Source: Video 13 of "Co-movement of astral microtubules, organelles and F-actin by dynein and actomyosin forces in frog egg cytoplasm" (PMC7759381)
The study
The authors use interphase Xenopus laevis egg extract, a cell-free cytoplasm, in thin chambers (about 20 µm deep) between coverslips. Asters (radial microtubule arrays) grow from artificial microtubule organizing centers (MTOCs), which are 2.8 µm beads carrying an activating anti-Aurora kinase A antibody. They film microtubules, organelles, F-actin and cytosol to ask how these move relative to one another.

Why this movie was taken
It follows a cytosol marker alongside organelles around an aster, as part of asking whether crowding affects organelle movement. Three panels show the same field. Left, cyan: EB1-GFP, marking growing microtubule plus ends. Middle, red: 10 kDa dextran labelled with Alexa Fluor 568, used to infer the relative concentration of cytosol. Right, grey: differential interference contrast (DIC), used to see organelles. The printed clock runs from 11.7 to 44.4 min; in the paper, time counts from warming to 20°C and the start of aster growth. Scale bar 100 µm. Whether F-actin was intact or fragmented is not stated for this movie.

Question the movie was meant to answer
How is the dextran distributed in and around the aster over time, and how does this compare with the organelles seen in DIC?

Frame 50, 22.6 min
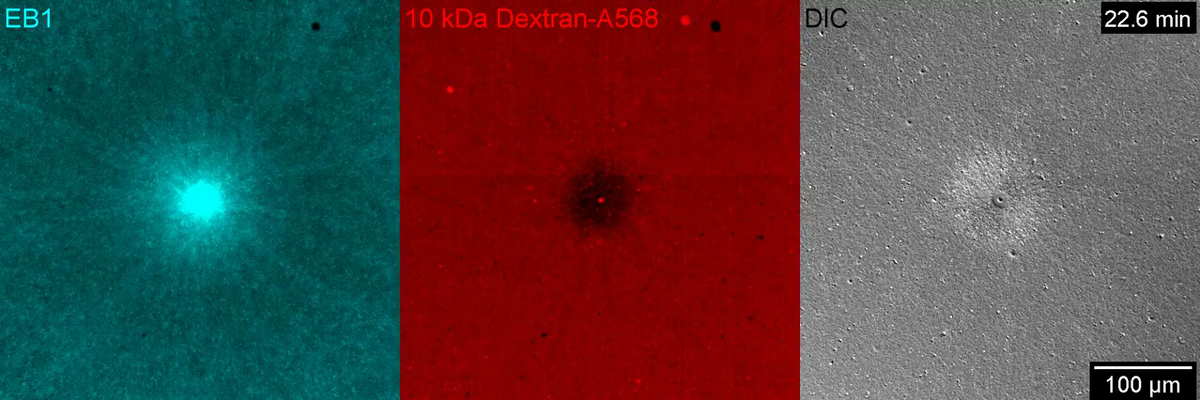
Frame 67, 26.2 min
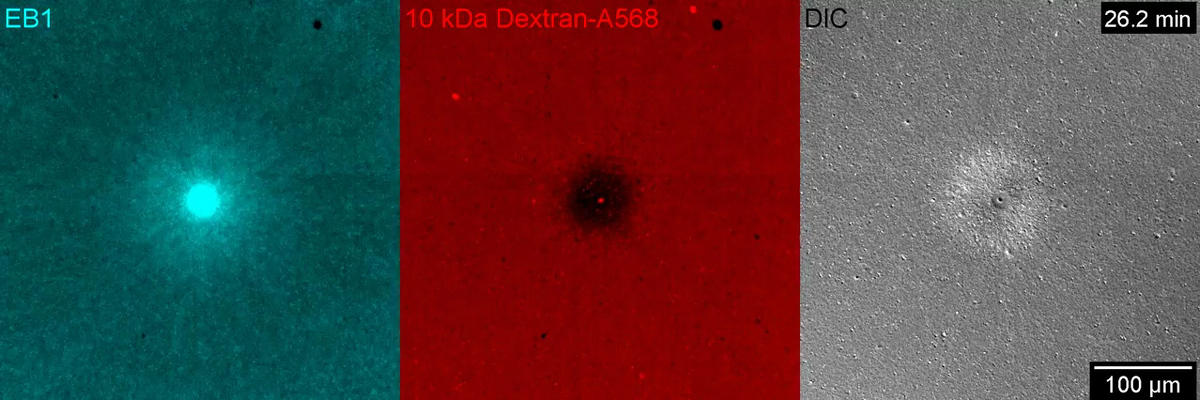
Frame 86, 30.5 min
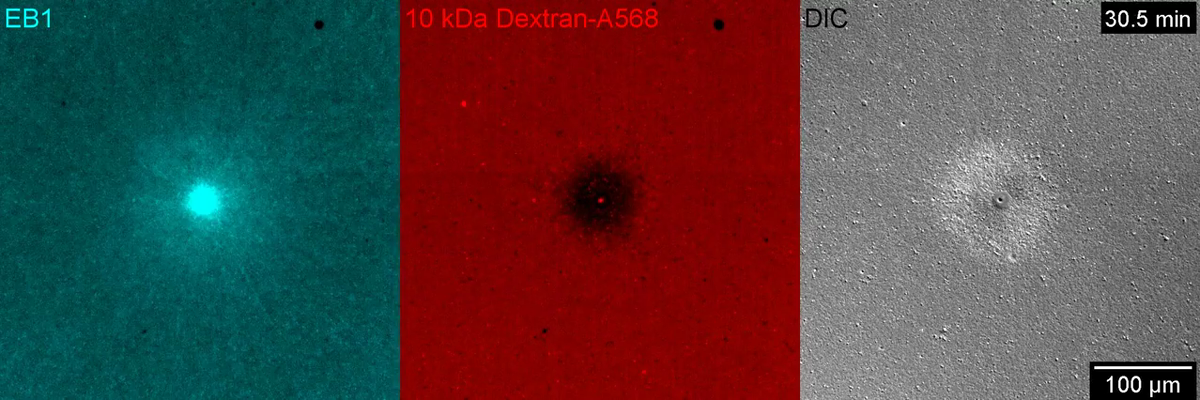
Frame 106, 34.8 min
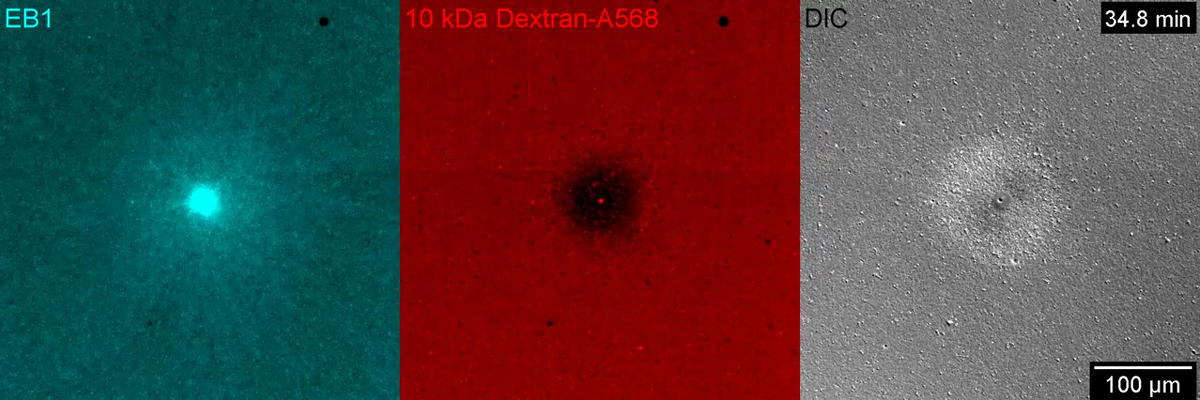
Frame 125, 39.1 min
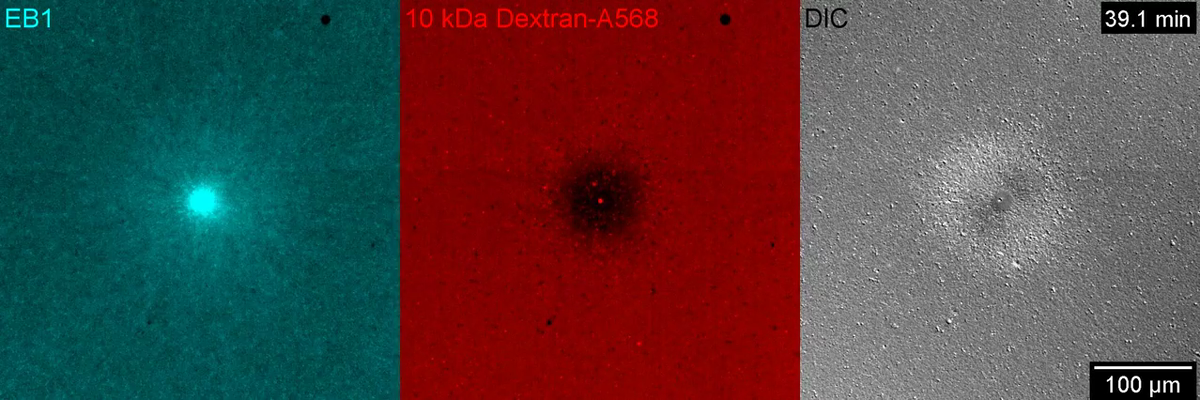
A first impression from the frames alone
The dextran-excluding disc and the DIC organelle zone are two different regions that separate further over time. Seen: the dark dextran disc stays near 35 µm radius and grows only modestly late, while the DIC granule zone is always wider and extends from about 50-60 to nearly 90 µm. The outer granule ring, although coarse and well bounded in DIC, removes little dextran. Inference: the main excluder may not be the large granules. A finer membrane component (ER, small vesicles, mitochondria) could be held near the MTOC while yolk-like or other large bodies sit outside and move out first, so organelles would be sorted by size or by motor affinity. A density gradient of one organelle mixture is the simpler alternative.

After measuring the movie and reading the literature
Dextran-poor aster core lies inside wider granule zone
In one filmed aster in frog egg cytoplasm, the central region that pushes out a small sugar tracer grew only from about 34 to 43 µm in radius while the surrounding zone of visible granules spread from about 54 to 81 µm; what fills the core was not labelled.

What cannot be settled first: this is one aster in the only dextran movie (1 of 1), with no ER label and no z-stack, so the identity of the core excluder is untested. The one other DIC-plus-ER movie, Video 3, shows ER and DIC zones of similar width when F-actin is fragmented, though at 7.5 µm per pixel in crowded asters.

A growing aster gathers organelles, and the volume they take must come from the cytosol. The first reader saw that the dextran-poor disc is smaller than the DIC organelle zone and that the two drift apart. That is there. From 22.6 to 44.1 min the half-maximum radius of dextran loss goes from 34 to 43 µm, and the DIC zone from 54 to 81 µm by brightness, 53 to 85 µm by texture, errors 1-3 µm. Drift and clipping do not explain it. Two corrections: the disc does grow and soften, and the ring does lose some dextran, about 1-1.5% against about 12% at the centre if the display is linear.

Granules are not the whole excluder, but the evidence is mixed. In the late ring they sit on dextran shadows (4 of 4 windows at r 60-90 from 30 min); in the core they do not (0 of 6). A smooth patch by the bead is very dextran-poor late on, but it is small. DIC texture at equal dextran loss rises over twofold from 22.6 to 39.1 min at low loss, only 1.3-fold at moderate loss. A single mixture with coarsening granules and a DIC-blind centre therefore remains possible.

DIC features move in until about 21 min, converge near 50-60 µm at 25-32 min, and move out by 38-44 min. A hand estimate from this flow gives the observed dextran edge and about half of the DIC spread. I infer that layers form early and are then stretched, with organelles added outside; continued active sorting is not needed.

ER is the likely core excluder: the paper puts exclusion where ER is densest, and Fig. 6B' shows ER at the centre and mitochondria off-centre. Against this, that peak is near 20 µm, not 45-70, and Video 11 shows no clear layers. Yolk-like bodies are unlikely, since yolk is removed from the extract.

Fig. 7 supplement 3 plots dextran only to 18.3 min and no DIC. A 2026 preprint notes distinct organelle distributions near centrosomes. What is left as new is the measured gap and its late growth: a modest extension of known layering. Decisive test: dextran with ER and mitochondrial labels, confocal, to 45 min.

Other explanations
1. One organelle mixture with a density gradient, and a DIC-blind dense centre (about 30%). For: widefield dextran integrates depth, DIC reads mainly the focal plane (20x NA 0.75); ER and DIC widths match in Video 3 F-actin fragmented; organelles 'may be physically connected'; at moderate dextran loss the DIC texture changes only 1.3-fold from 22.6 to 39.1 min. Against: larger changes at low loss; smooth core with growing local dextran deficit.
2. Coarsening or clumping of granules (about 15%, can add to 1). For: texture depends on particle size as well as volume. Against: DIC mean brightness spreads in the same way.
3. Focus change or a layer at one glass surface (about 5%). For: the bead changes from dark to bright in DIC late on; no z-stack exists. Against: the gap grows steadily from 22 min, before that change; late ring granules shadow the dextran.
4. Continuing sorting by size or motor affinity with large bodies moving out first (low). Against: late flow is smooth with radius in DIC; yolk platelets and lipid droplets are removed during extract preparation. Single granule classes were not tracked, so it is not excluded.

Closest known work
Nearest: PMC7759381 (opened, source). Same aster and dextran exclusion, linked to ER; ER against mitochondria profiles in separate asters. Left as new: the DIC zone measured against dextran, and behaviour after 18.3 min.
PMC13640693 (opened, bioRxiv 2026, passages): in actin-intact cycling Xenopus extract 'each organelle displayed a distinct distribution near the centrosomes'. Layering is thus a known kind; no dextran-DIC comparison found in the passages read.
PMC9508076 (opened, passages): self-organised Xenopus extract has ER-depleted and ER-enriched inner areas and a contiguous-ER outer interior; measures diffusion, not exclusion by radius.
Not opened, abstracts only: PMC12516129, PMC5207775, PMC10690056.

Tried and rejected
Clipping as the cause of the disc edge: few clipped pixels; the gap holds at the 50%, 25% and 10% levels from 22 min. Drift: bead fixed. Texture-only artefact: DIC brightness gives similar radii. Smooth-core segmentation by local SD: found only from 39 min and tiny, so weak. Video 3 as ER-DIC replicate: does not support the gap with F-actin fragmented, too coarse to refute. Video 10 acidic-ER offset: saturated, weak. At least one identical consecutive frame pair; not expected to change the trends. First script failed on an import.

